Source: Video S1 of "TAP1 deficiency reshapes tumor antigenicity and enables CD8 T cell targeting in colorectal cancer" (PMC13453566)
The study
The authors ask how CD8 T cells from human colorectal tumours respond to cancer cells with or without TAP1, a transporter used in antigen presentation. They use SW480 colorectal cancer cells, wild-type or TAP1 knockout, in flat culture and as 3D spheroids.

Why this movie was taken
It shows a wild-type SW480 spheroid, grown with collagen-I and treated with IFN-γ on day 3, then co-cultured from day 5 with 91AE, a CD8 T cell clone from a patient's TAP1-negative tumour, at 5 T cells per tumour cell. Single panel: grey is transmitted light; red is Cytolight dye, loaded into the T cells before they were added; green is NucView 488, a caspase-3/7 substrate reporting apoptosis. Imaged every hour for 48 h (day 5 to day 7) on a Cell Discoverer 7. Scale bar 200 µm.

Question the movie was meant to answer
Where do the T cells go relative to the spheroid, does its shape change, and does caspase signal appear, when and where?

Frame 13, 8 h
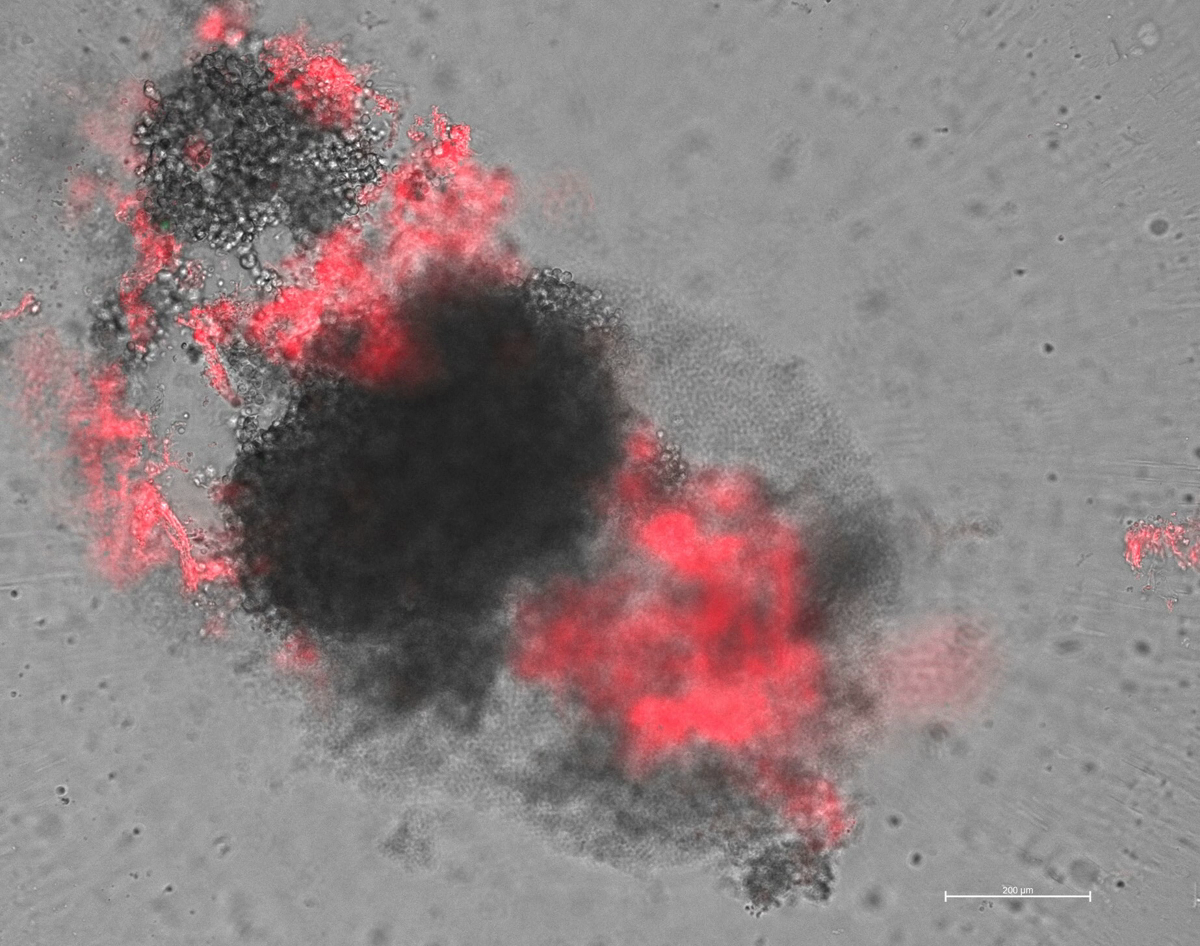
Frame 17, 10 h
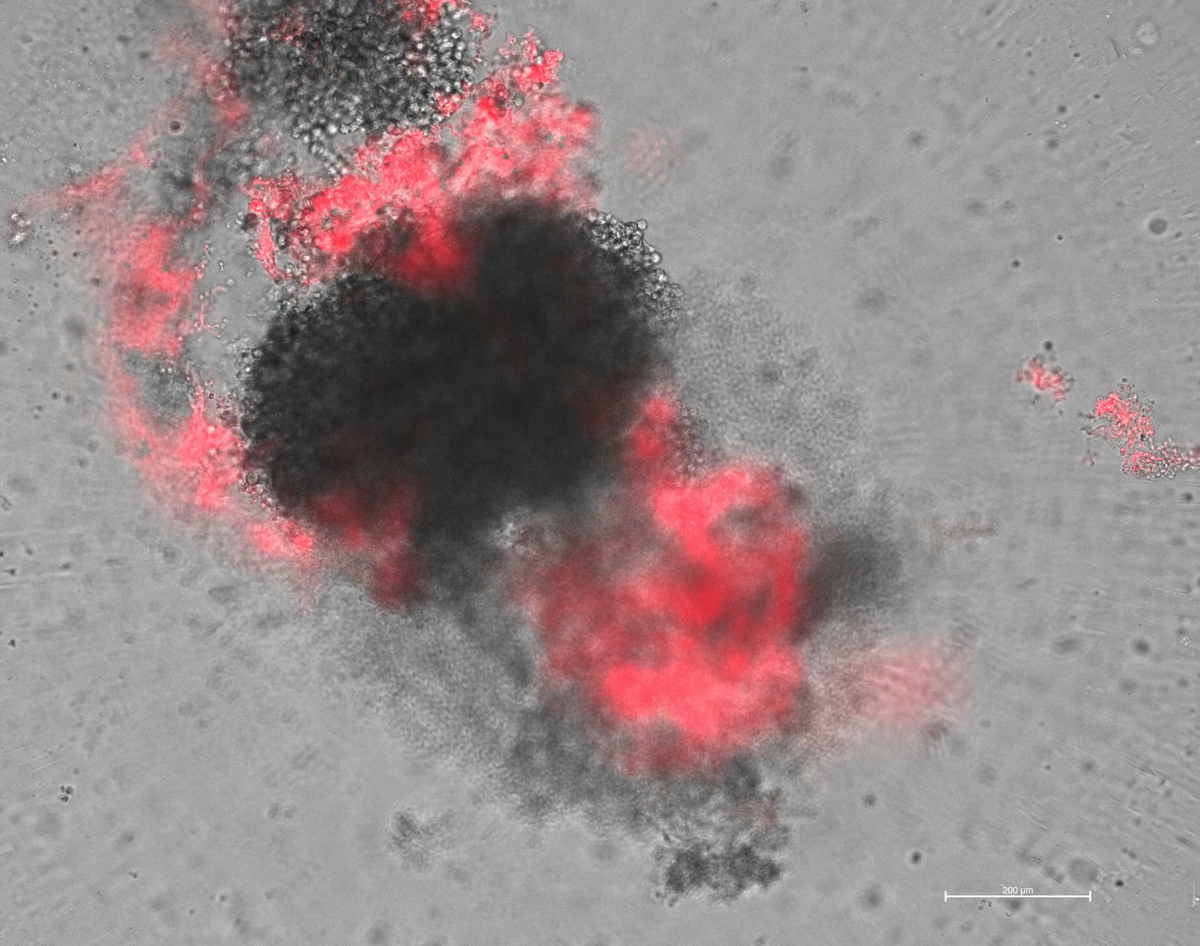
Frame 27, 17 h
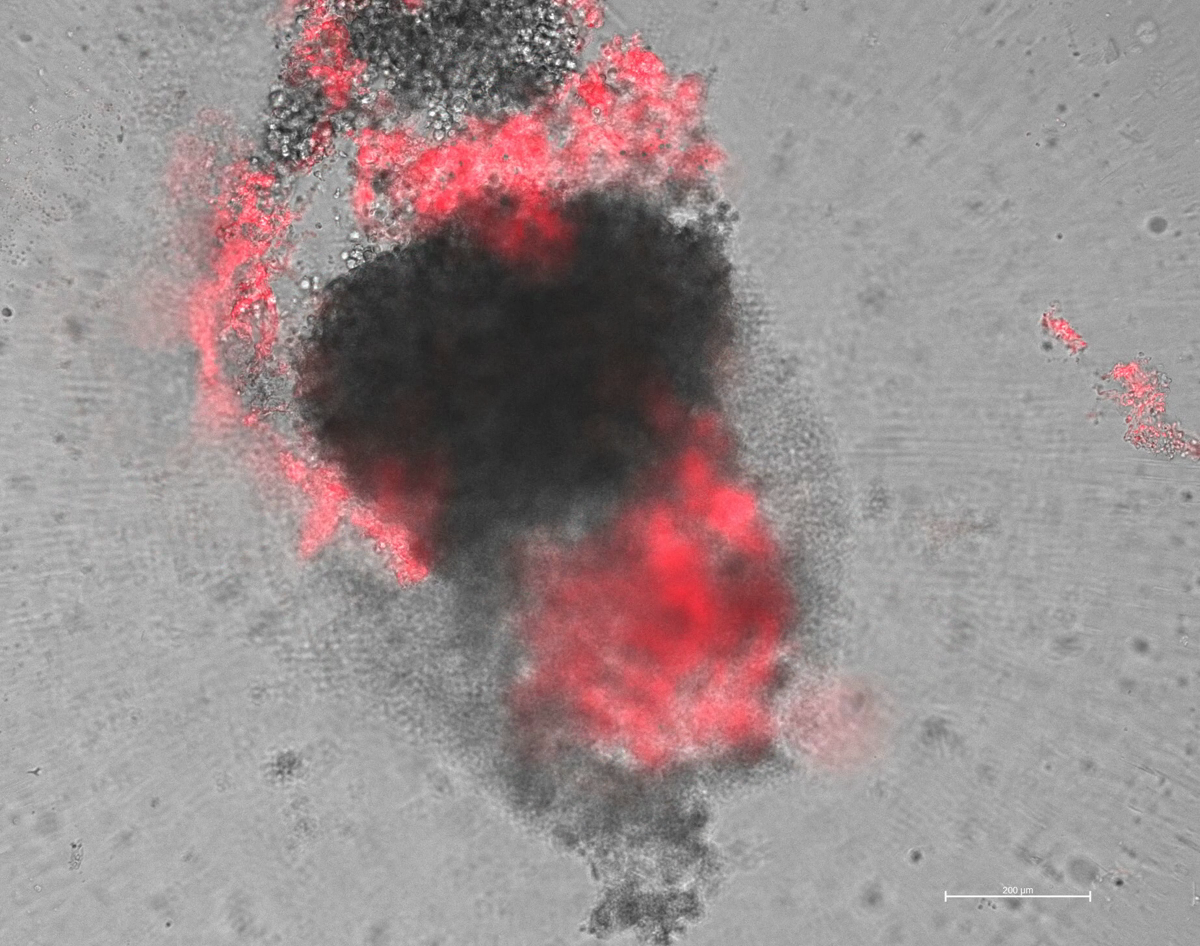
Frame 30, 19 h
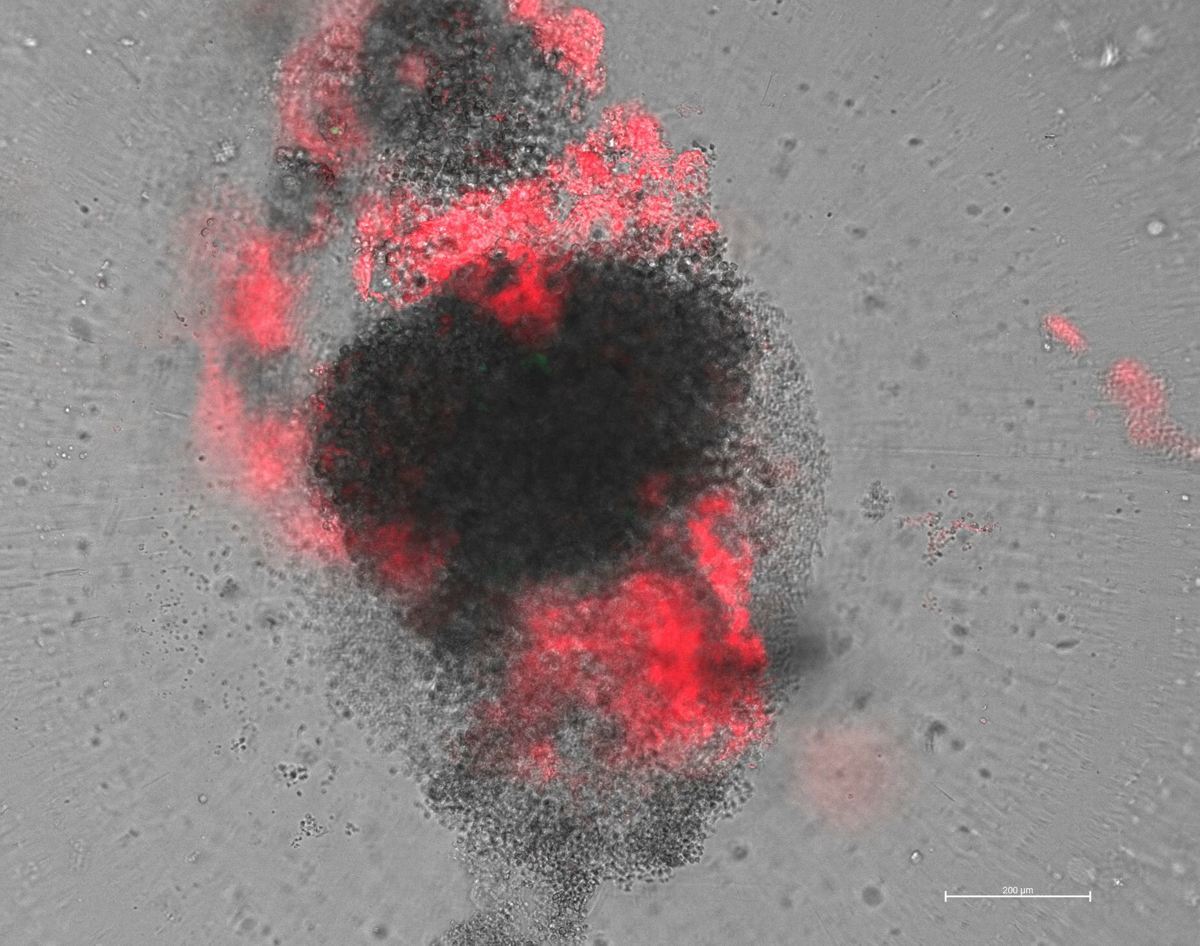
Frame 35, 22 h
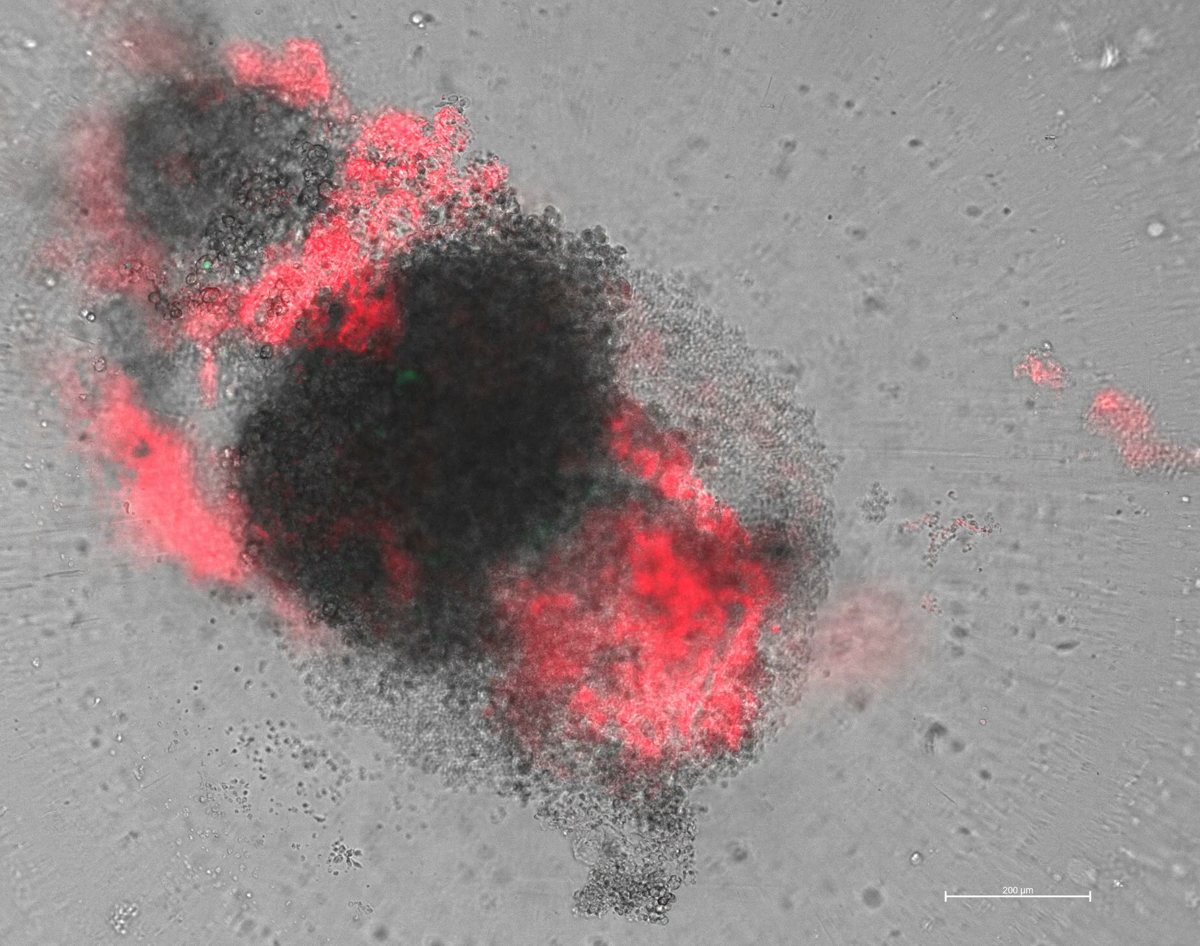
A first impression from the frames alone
Expanding rounded-cell fringe may be a distinct population: loosened round SW480 cells or dye-diluted T cells. Seen: a grainy, defocused halo lies beside this flank from about 8 h, earlier than the notes' emphasis on 27 h. It comes into focus around 19-25 h and becomes a wide, cohesive, protruding layer by 48 h. Toward the large aggregate it grades through dimly Cytolight-positive cells instead of ending sharply. Established: SW480 contains epithelial and round, loosely adherent subtypes, and division dilutes a loaded dye. Inference: a round subtype may be sorting out or growing outward, or T cells may be enlarging and dividing next to tumour with loss of dye. The second would change the reading of 'peripheral' T cells, because many could be unlabelled. Settled loose cells being gathered in, or a tilting layer, could also contribute.

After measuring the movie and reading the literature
Loose-cell fringe is two layers, not one
In this one well the loose rim beside the tumour ball holds two textures: a fine one like the dyed T cell clump, and a coarse one like undyed tumour cells that comes to dominate; what the cells are was not tested.

What could not be tested comes first. Nothing in this movie marks tumour cells or CD8 cells, single cells cannot be followed between hourly frames, and there is no z-stack. The identity of the fringe cells, and any loss of dye by division, therefore stay open. Everything below is one well.

The fringe is real but is not one expanding layer. Early, it is a fine bed low in the well, visible under the lower flank by frames 3-8 and uncovered on the named flank as the loose assembly shifts. Its maximum width is 352 um at frame 13 and 370 um at frame 75, though it varies between; the median gap rises from 116 to 344 um. Falling focus makes it sharp: the wall strip blurs as the fringe sharpens. Exposure, rotation and growth cannot be separated.

From frame 40 two textures can be told apart. In a calibrated test the unlabelled tumour satellite scored coarse in 42 of 50 tiles and the dyed T cell aggregate fine in 19 of 20; blurring fine cells never made them coarse. Both textures occur in 22 of 22 images, and the coarse share rises from 0.36 to 0.72 (rho 0.55), but falls back to 0.36-0.44 at frames 72-73 when the assembly turns. The outermost-band test was inconclusive.

Fine cells are somewhat redder: medians higher in 9 of 9 frames, but the fraction above threshold in only 7 of 9, and without steady fading. They are pale as soon as they can be seen. Weak staining, feeder remnants, debris or red bleed would look the same as dilution.

Video S2 has the fine pale bed but almost no coarse tiles, 5-9 of 148-189 per frame. Among T cell-free stills, 2 of 4 conditions show loose unlabelled cells, but the matched one is smooth. So T cells are not required for loose cells in this system, while their role in this well is unknown. The movie's last frame does not match the published still for its condition.

The best reading, inferred, is loosely attached SW480 cells over a bed of poorly dyed T cell-sized cells. A loose, partly living outer layer on SW480 spheroids is already published under drug (PMC5687732), and the source paper's stills show loose cells without discussing them. What remains is a caution: rim width mixes focus, movement and growth, and red area may miss T cell-sized cells. A tumour label, CD8 stain and z-stack would decide.

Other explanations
1. T cells enlarging, dividing and losing dye (about 0.1 for the coarse layer). For: pale small cells, graded red border. Against: already pale when first resolvable, no steady fading over 9 frames; coarse texture matches the tumour satellite; low TNF and no extra NucView with WT spheroids (Fig. 5C,D), so antigen-driven division is not expected (inference). Activated blasts and per-cell dilution were not tested and are not excluded.
2. A distinct round SW480 subtype (about 0.1). For: SW480 has a poorly adherent sphere population. Against: it forms compact structures in collagen (PMC11379671). No marker here.
3. Focus and pose only (about 0.15). For: focus falls, assembly rotates, early maximum width equals late; coarse share drops when it turns. Against: blurring fine zones never yields coarse tiles, and both textures share the same images.
4. Fine pale cells are understained T cells, feeder remnants or debris; or their faint red is bleed from the aggregate (open). TILs were amplified on irradiated feeders; dye was brief. Not tested.
5. T cells loosen WT spheroids without killing (about 0.12). For: smooth matched 0:1 still. Against: loose cells in 2 of 4 T cell-free conditions; no comparable rim in the published IFN-gamma WT 5:1 still.

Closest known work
Nearest opened: PMC5687732. SW480 spheroids are the least cohesive of three colorectal lines and under 5-FU form a diffuse, loosely attached outer layer, about half of it living, within 24-48 h. Same line and appearance. Differs: drug-induced, no T cells or IFN-gamma. What is left as new: only the layering over a fine pale bed in a T cell co-culture, in one well.
PMC11379671 (opened): poorly adherent SW480 sphere population, compact in collagen.
PMC6417026 (opened): T/NK infiltration, apoptosis and destruction of HT29 spheroids; killing-driven.
PMC8124513 (abstract only): viable floating cells from SW620 and other lines.
PMC7614694 (abstract only): dilution dyes halve per T cell division; general principle.
PMC13453566: source paper, opened.

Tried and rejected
Total surround area: no trend, and the mask takes in clusters and satellites. Autocorrelation spacing: unstable in small boxes and defocus. Peak spacing alone: a 1.5 px blur moves small cells from 8.7 to 10.7 um spacing, mimicking coarse ones, so contrast and fine detail were added and then a calibrated tile test. Outermost-band composition: inconclusive, several empty values. Searches for non-killing T cells loosening spheroids found nothing close, which does not show absence from print.

